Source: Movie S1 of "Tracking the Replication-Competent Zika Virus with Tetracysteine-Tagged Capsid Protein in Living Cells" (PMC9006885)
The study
The authors insert a short tetracysteine (TC) tag into the capsid protein of Zika virus, between amino acids 27 and 28 (TC27, Natal-RGN strain). The tag can be labelled in living cells with membrane-permeable biarsenical dyes that become fluorescent on binding it. They use this to follow capsid protein and virus particles.

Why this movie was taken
To follow the tagged capsid protein inside a living infected cell. Vero cells were infected with the TC27 virus (MOI 1); at 7 h post-infection the medium was replaced with medium containing 0.4 µM ReAsH, for pulse-chase labelling. Red: ReAsH, reporting TC27 capsid protein. Blue: Hoechst 33258, nuclei. Single panel, confocal microscopy. The printed clock runs from 0 to 201 min; the text says images were taken every 2 min, but the file has 46 frames. How clock zero relates to dye addition is not stated exactly, nor is whether the view is a single plane or a 3D rendering. Scale bar 2 µm.

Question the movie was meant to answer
Where is the labelled capsid protein in the cell, and do its amount, its distribution or the nucleus change over time?

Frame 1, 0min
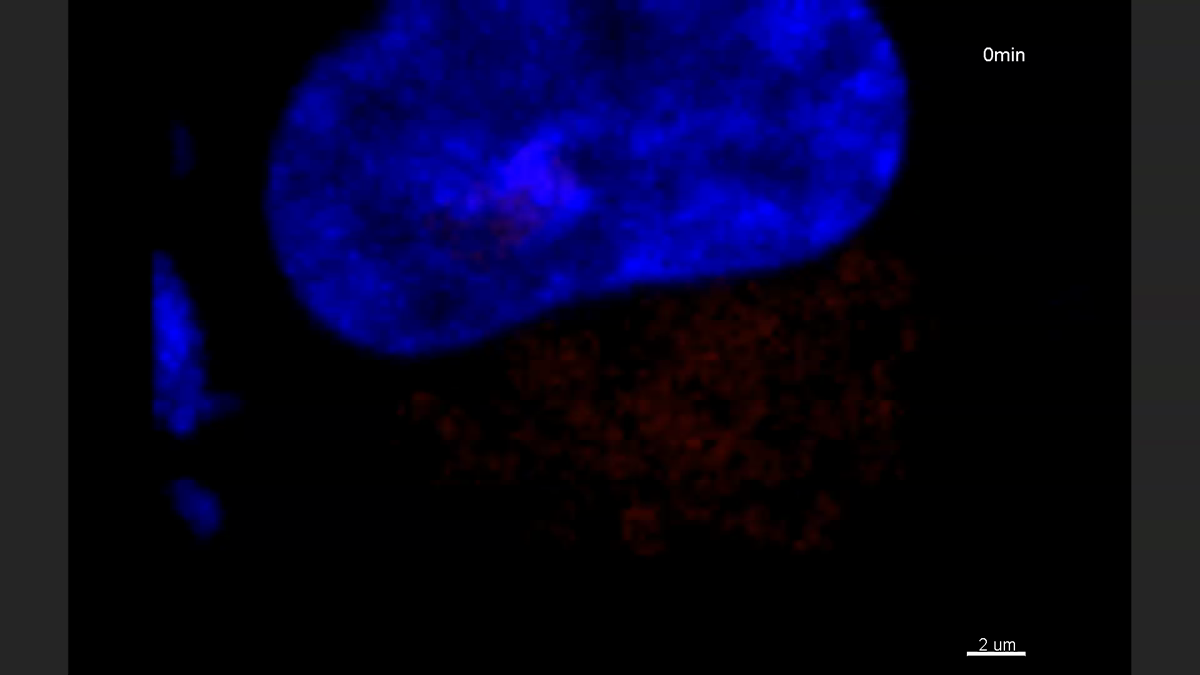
This Vero cell is early in Zika infection, at least 7 h in, and already has a weak pool of ReAsH-labelled material, presumably TC27 capsid, packed beside its nucleus. In flaviviruses generally, the genomic RNA is translated at the endoplasmic reticulum into one polyprotein. The viral protease NS2B-NS3 frees capsid on the cytosolic side, where capsid binds new genomes that then bud into the ER lumen. Capsid is also known to reach lipid droplets and nucleoli (PMC7260208), so its location hints at which job it is doing. ReAsH fluoresces once it binds the tetracysteine tag, so a rising signal could mean capsid synthesis, continued dye binding, or both.

The labelled material forms a dim, granular meshwork against the shallow concave side of the nucleus, fitting perinuclear ER and replication membranes, although no ER marker confirms this. A smaller, equally dim patch lies within the nuclear outline, partly over a dense Hoechst-stained chromatin clump. This could be capsid in a nucleolus edged by heterochromatin, but material above or below the nucleus, or ReAsH bound to cellular cysteine-rich proteins, could look the same. The nucleus is large, smooth-edged and without fragmentation or general condensation, so it shows no sign of cell death yet. The Hoechst-stained pieces alongside probably belong to a neighbouring nucleus.

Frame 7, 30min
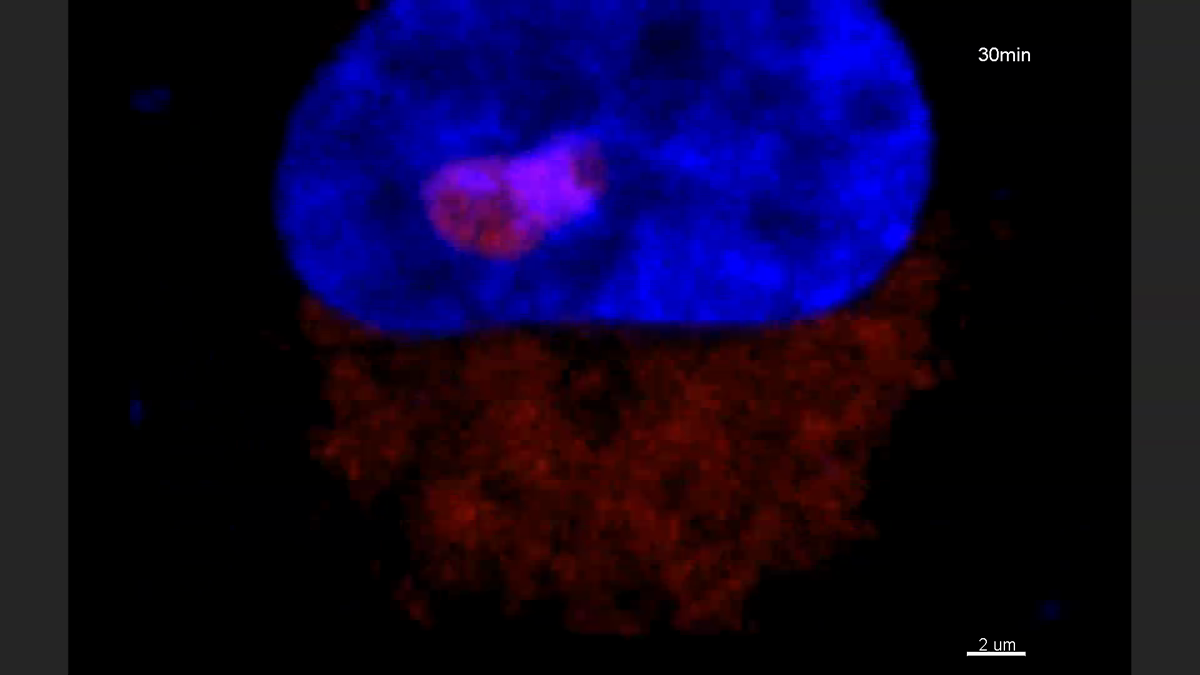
The infected cell's ReAsH-labelled pool grows steadily both beside and inside the nucleus, while the nucleus itself turns by about 10°, mostly between 15 and 30 min. The nuclear patch sharpens within 5–10 min into a compact, two-lobed body on either side of the dense chromatin clump, then brightens in place. It turns with the surrounding chromatin, and its larger lobe fills a Hoechst-poor gap by 30 min. Both fit a nucleolus with perinucleolar heterochromatin better than cytoplasm lying over the nucleus. Capsid is small and very basic, so it could enter through nuclear pores and be held by nucleolar RNA.

Meanwhile the perinuclear meshwork fills in and spreads along the flank of the nucleus, although part of its early outer edge is only the image boundary. From 15–20 min it leaves one weakly labelled pocket against the nucleus. Because both pools rise together, with no visible transfer between them, continuing dye binding to capsid already present may contribute; the Hoechst signal also rises, by roughly an eighth, so dye may still be entering. New synthesis may add to it, and cysteine-rich host proteins remain possible.

The nucleus's concave side levels out mainly because the nucleus turns. Its chromatin shows no general condensation.

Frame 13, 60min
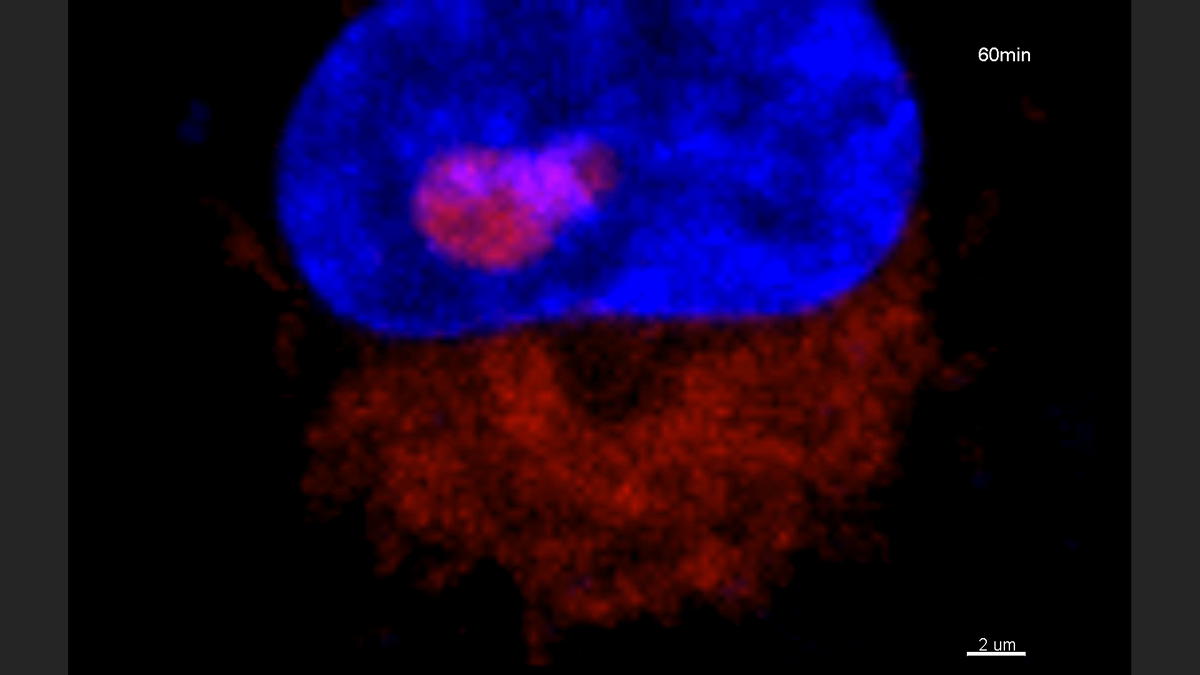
The infected cell's presumed nucleolus starts to enlarge while ReAsH signal keeps rising in the same two compartments, so labelled capsid is probably being retained at existing sites rather than moved to new ones. The labelled body grows from about 16 to 20 µm² by 60 min, mostly in its larger lobe. Brighter edges cannot explain this, because the outline is taken relative to its own brightness and the Hoechst-poor gap it fills widens too, while the chromatin clump between the lobes shrinks. The nucleus keeps its width, yet a focus shift toward the middle of the nucleolus could still contribute. The surrounding nucleoplasm stays below what the display shows, so capsid in transit could be present but too dilute to see.

The perinuclear meshwork brightens in parallel and now curves clearly around the pocket, which is a few micrometres wide and much dimmer than its rim. In other Zika-infected cells the ER forms a ring-shaped viroplasm with the centrosome at its core (PMC8699624), and this arrangement resembles it, although a vacuole is possible. Short strands at the meshwork margin and beside the nucleus change from frame to frame, perhaps ER tubules or mitochondria.

The parallel gains still cannot separate synthesis from dye binding. The nucleus pauses its turning and remains intact, without general chromatin condensation.

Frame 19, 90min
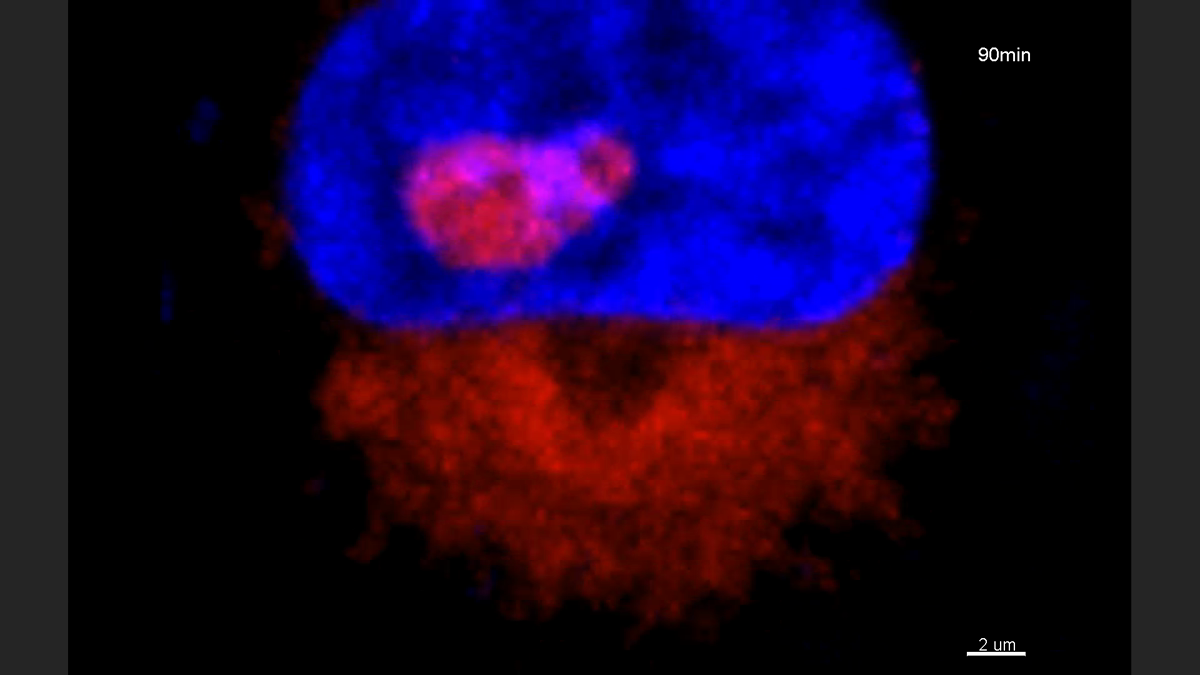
The infected cell's presumed nucleolus enlarges further, from about 20 to 26 µm² between 60 and 90 min, fastest up to 80 min, while ReAsH signal rises in both pools without a burst or visible exchange between them. The Hoechst-poor gap under its larger lobe roughly doubles and the chromatin clump between the lobes thins, so the nucleolus probably pushes chromatin aside or comes into fuller focus. Expansion could reflect stored capsid, altered ribosome production, or the cell's own growth; nothing here separates them. The smaller lobe shows a dim centre inside a labelled rim, clearest by 90 min although some dimming was there earlier. Labelled capsid may favour one nucleolar subregion, perhaps the RNA-rich granular component.

The perinuclear meshwork brightens by about a third, growing denser and more continuous, strongest around the pocket and thinner toward its ragged, shifting margin. The pocket persists but holds rather more label than before. The nuclear edge facing it has a shallow indentation, and after 75 min the nucleus turns again by about 5°. In other Zika-infected cells the nucleus becomes bean-shaped beside the viroplasm (PMC8699624), so this arrangement fits one, though a vacuole remains possible.

The continued rise shows no plateau, yet slow dye entry could explain it as well as new synthesis. Chromatin remains uncondensed overall.

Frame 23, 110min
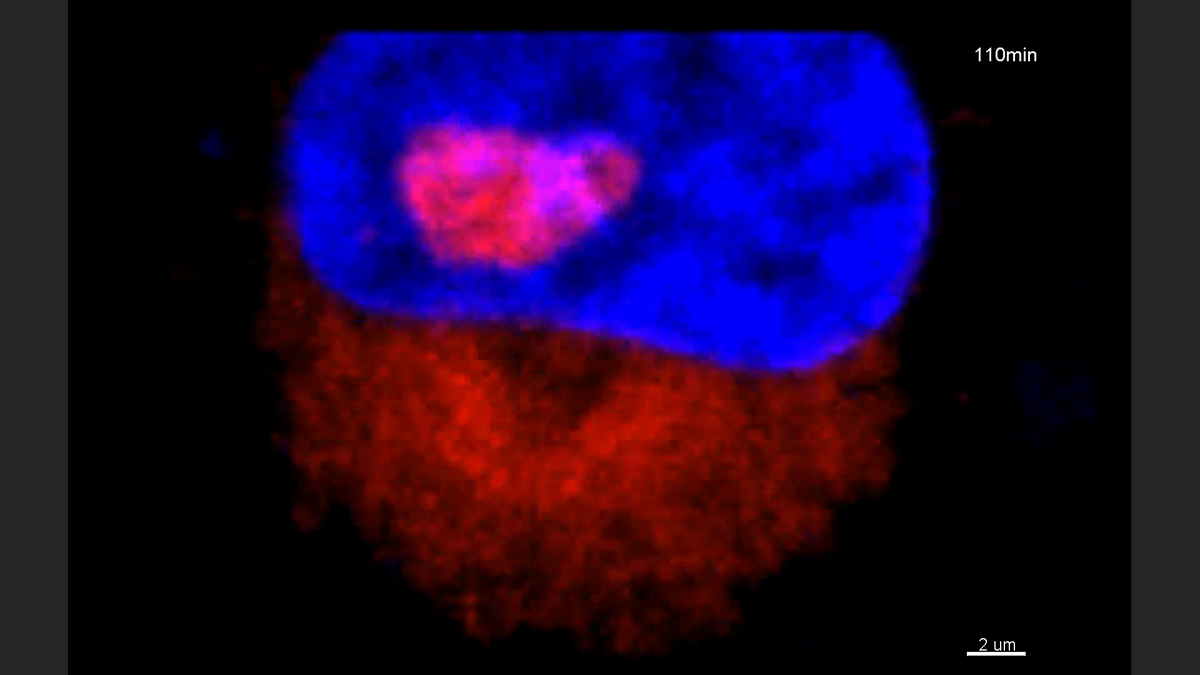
The infected cell's nucleus turns by about 9° in 20 min, while its presumed nucleolus goes on gaining ReAsH signal. The half of the nucleus away from the nucleolus moves toward the labelled meshwork and the other half draws back. The line joining the nucleolar lobes turns by the same amount, as does the chromatin pattern, so this is rotation rather than local bulging. Cytoskeletal force is a likely cause, but with no cell border visible the whole cell could be turning. The flat far edge of the nucleus is only the image boundary.

The meshwork shifts in the same direction, along the flank toward the nucleolar end, and by 110 min its pocket has moved with it, narrowing and partly filling. Nucleus and perinuclear cytoplasm therefore appear to turn together. This joint movement fits a centrosome–Golgi region embedded in ER, but does not exclude a vacuole.

The nucleolus brightens by about a quarter, the meshwork by only a few percent, so the pools begin to diverge. Nucleolar retention could outlast cytoplasmic gain, though focus could contribute. Nucleolar enlargement slows, and the smaller lobe keeps its dim interior. A second, tiny labelled spot appears in the nucleus near the nucleolar end, perhaps a small nucleolus. Chromatin shows no general condensation.

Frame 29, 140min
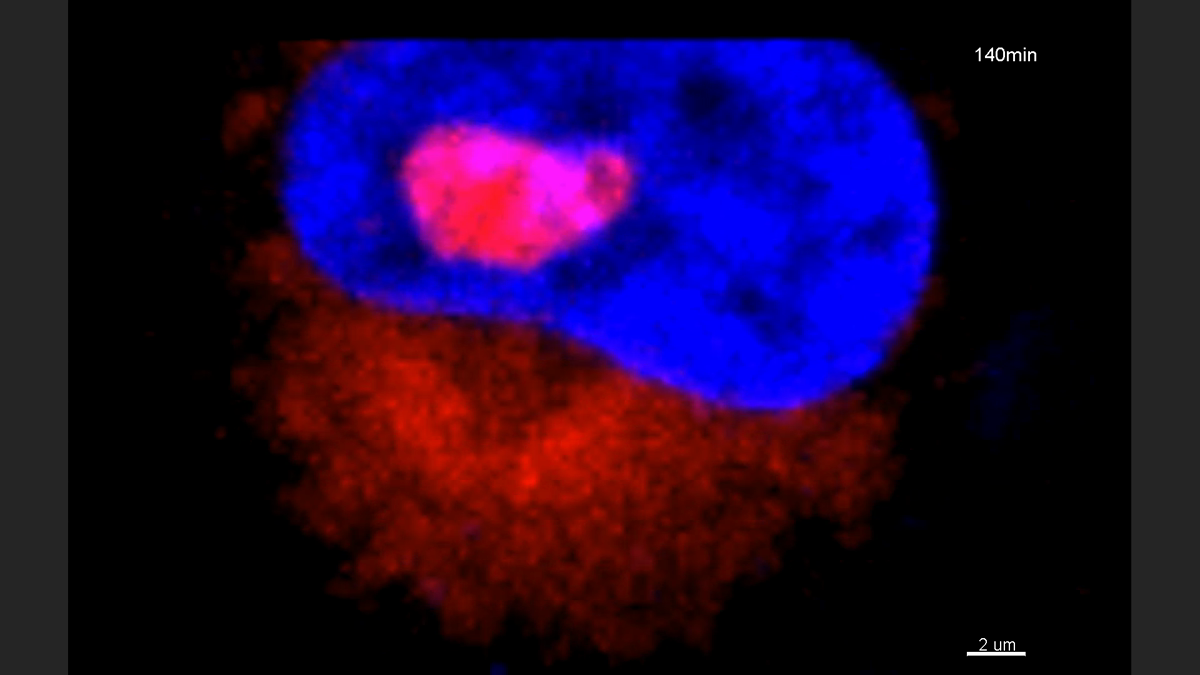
The infected cell's nucleus keeps turning, by a further 7–8° until about 135 min, and now also seems to bend, while its presumed nucleolus goes on gaining ReAsH signal. The half away from the nucleolus moves on, more slowly than between 90 and 110 min, and ends over a micrometre further toward the meshwork by 140 min. Chromatin-poor gaps in that half move with its edge, so the nuclear contents travel too, rather than just the envelope bulging. The nucleolar axis turns only about half as much as the rest, which leaves a more kidney-shaped nucleus. Uneven cytoskeletal force is a likely cause, although a focus shift could contribute.

The nucleolus stops enlarging at about 28 µm². Its larger lobe looks filled, but by 140 min about 40% of the body is at the display's ceiling, so its real pattern and gain are increasingly hidden; the smaller lobe keeps its dim centre. The tiny nuclear spot stays in place. The meshwork gains little and shifts toward the nucleolar side, so the two pools still diverge: labelled capsid may be held longer in the nucleolus, or meshwork turnover may offset new labelling. The juxtanuclear pocket fills to over a third of its rim's brightness, which weakens a sealed vacuole. Labelled patches come and go along the nuclear flanks, perhaps ER. Chromatin remains uncondensed overall.

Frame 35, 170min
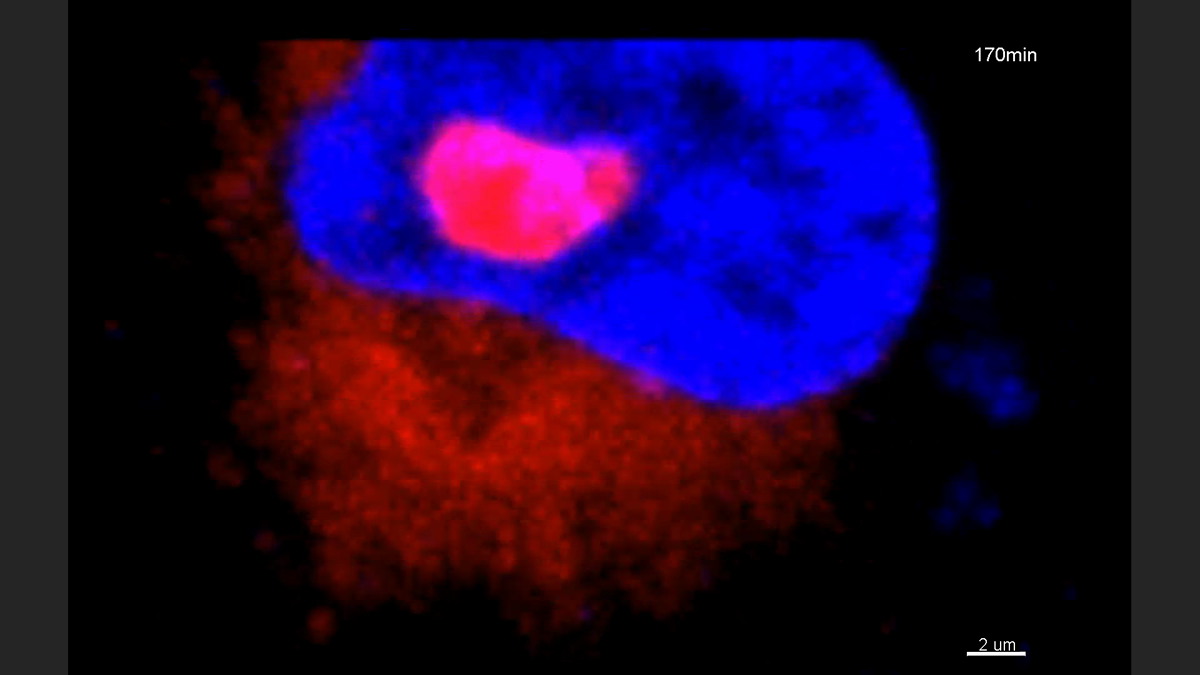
The infected cell's nucleus nearly stops moving toward the meshwork, while its presumed nucleolus looks increasingly uniform. The smaller lobe's dim centre brightens quickly between 150 and 165 min and largely disappears by 170 min. Labelled capsid may be entering a subregion it first avoided, but by then about two thirds of the nucleolus is at the display's ceiling, so internal structure can vanish simply by clipping, and a focal shift is also possible. The outline, which clipping affects less, becomes about 5% smaller and smoother.

The perinuclear meshwork shows no clear gain. Its edge beneath the far nuclear lobe draws back by about 2 µm along the nuclear flank, while labelled material builds up around the nucleolar end, where it settles against a flank that has been indenting since about 150 min. Cytoplasm moving around the nucleus could produce both changes. The juxtanuclear pocket persists as a small wedge between two brighter arms, still filling, so a partly open centrosome–Golgi region fits better than a sealed vacuole. A faint labelled haze also begins to appear in the nucleoplasm, perhaps dilute capsid or out-of-focus light.

Hoechst-stained clumps outside the nucleus gradually brighten, perhaps a neighbouring nucleus or DNA debris entering focus. This nucleus shows no fragmentation or general condensation.

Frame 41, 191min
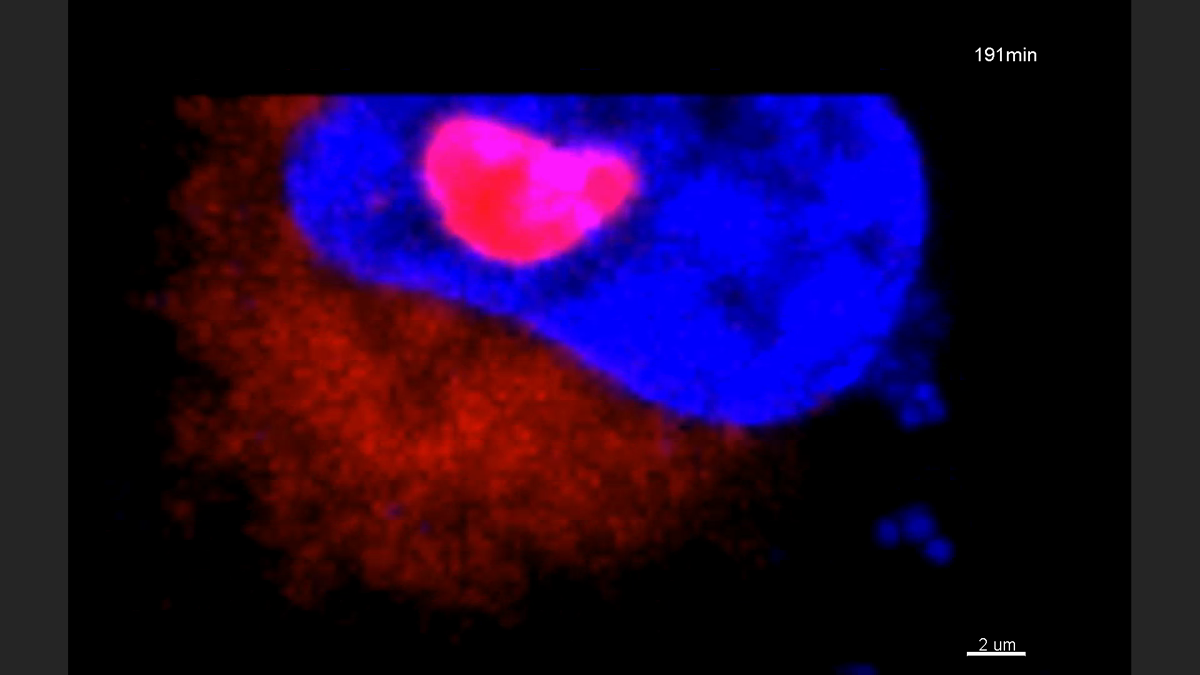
The infected cell's labelled cytoplasm redistributes around the nucleus: it widens by at least 2 µm beside the nucleolar end and withdraws almost completely from beneath the tip of the far lobe, mainly by 185 min. Its core brightness falls slightly rather than rising, so ER and cytoplasm moving around the nucleus explain this better than new capsid synthesis. The pocket is now only a faint dip whose depth hardly changes, so its identity remains open.

The presumed nucleolus is almost wholly at the display's ceiling, so whether it still gains capsid cannot be read. The tiny nuclear spot, which is not saturated, brightens by over a third and the nucleoplasmic haze increases, so nuclear labelling probably still rises while the meshwork fades, although scattered light could add to both.

The nucleus turns a few degrees further and its far lobe advances about half a micrometre, mostly by 185 min, into space the meshwork is leaving. Its apparent loss of area, and some of the apparent straightening of the indented flank, is cropping at the image boundary.

The outside Hoechst-stained clumps resolve into small round bodies that reach the nuclear edge by about 180 min, making extracellular or engulfed DNA debris likelier than the neighbouring nucleus suggested earlier. They do not visibly break from this nucleus, which remains uncondensed.

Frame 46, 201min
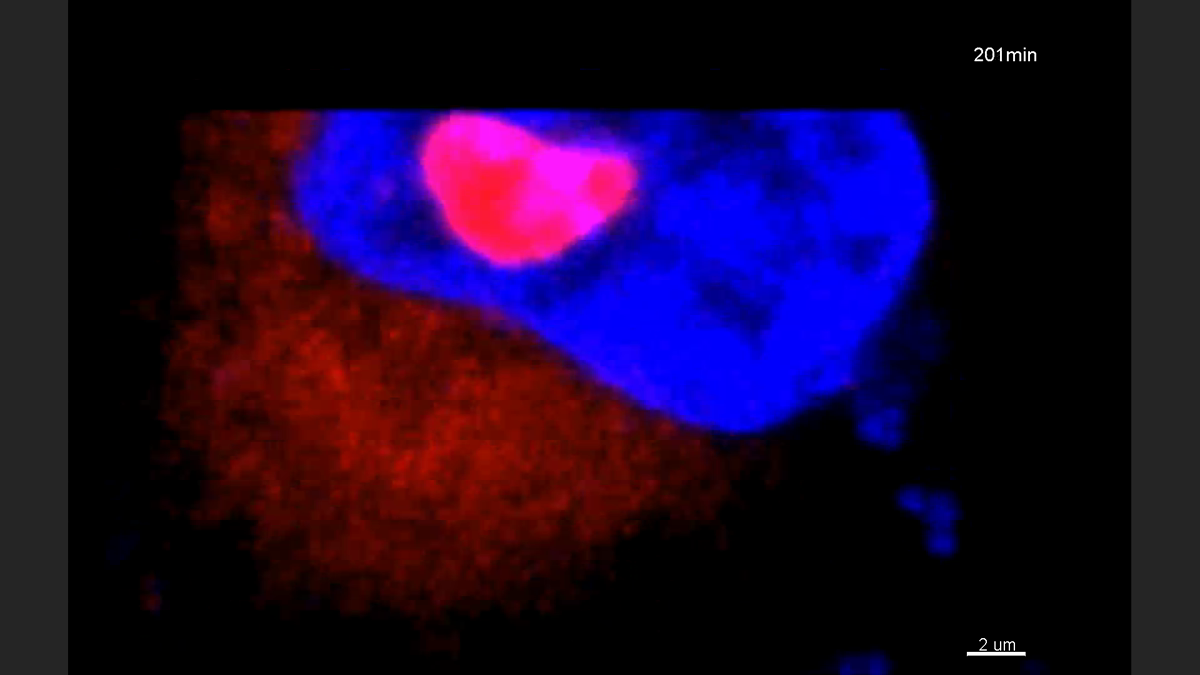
The infected cell ends the movie with its cytoplasmic ReAsH signal declining, its nuclear signal too bright on the display to follow, and the far lobe of its nucleus still being deformed. The presumed nucleolus keeps its two-lobed outline and size through 201 min, so it is retained without dispersing, but saturation would hide further gain or modest loss. The tiny nuclear spot no longer brightens. The meshwork core dims by about 12% in these 10 min and looks smoother, and its pocket is hardly distinguishable. Images are now taken every 2 min instead of 5, so bleaching is a likely cause, with defocus possible; this is not evidence of capsid loss.

The nuclear flank facing the small Hoechst-stained bodies gradually flattens by about half a micrometre, giving that lobe a more tapered end. Cytoskeletal force or pressure from adjacent material may be responsible, as the upper bodies lie against it, although a changing optical section remains possible. Those bodies, each about a micrometre wide, shift and regroup independently, which argues further against a neighbouring nucleus; DNA debris or contaminating microbes are both possible. Chromatin-poor gaps persist and the nucleus neither fragments nor condenses, so labelled material persists here without visible nuclear death.

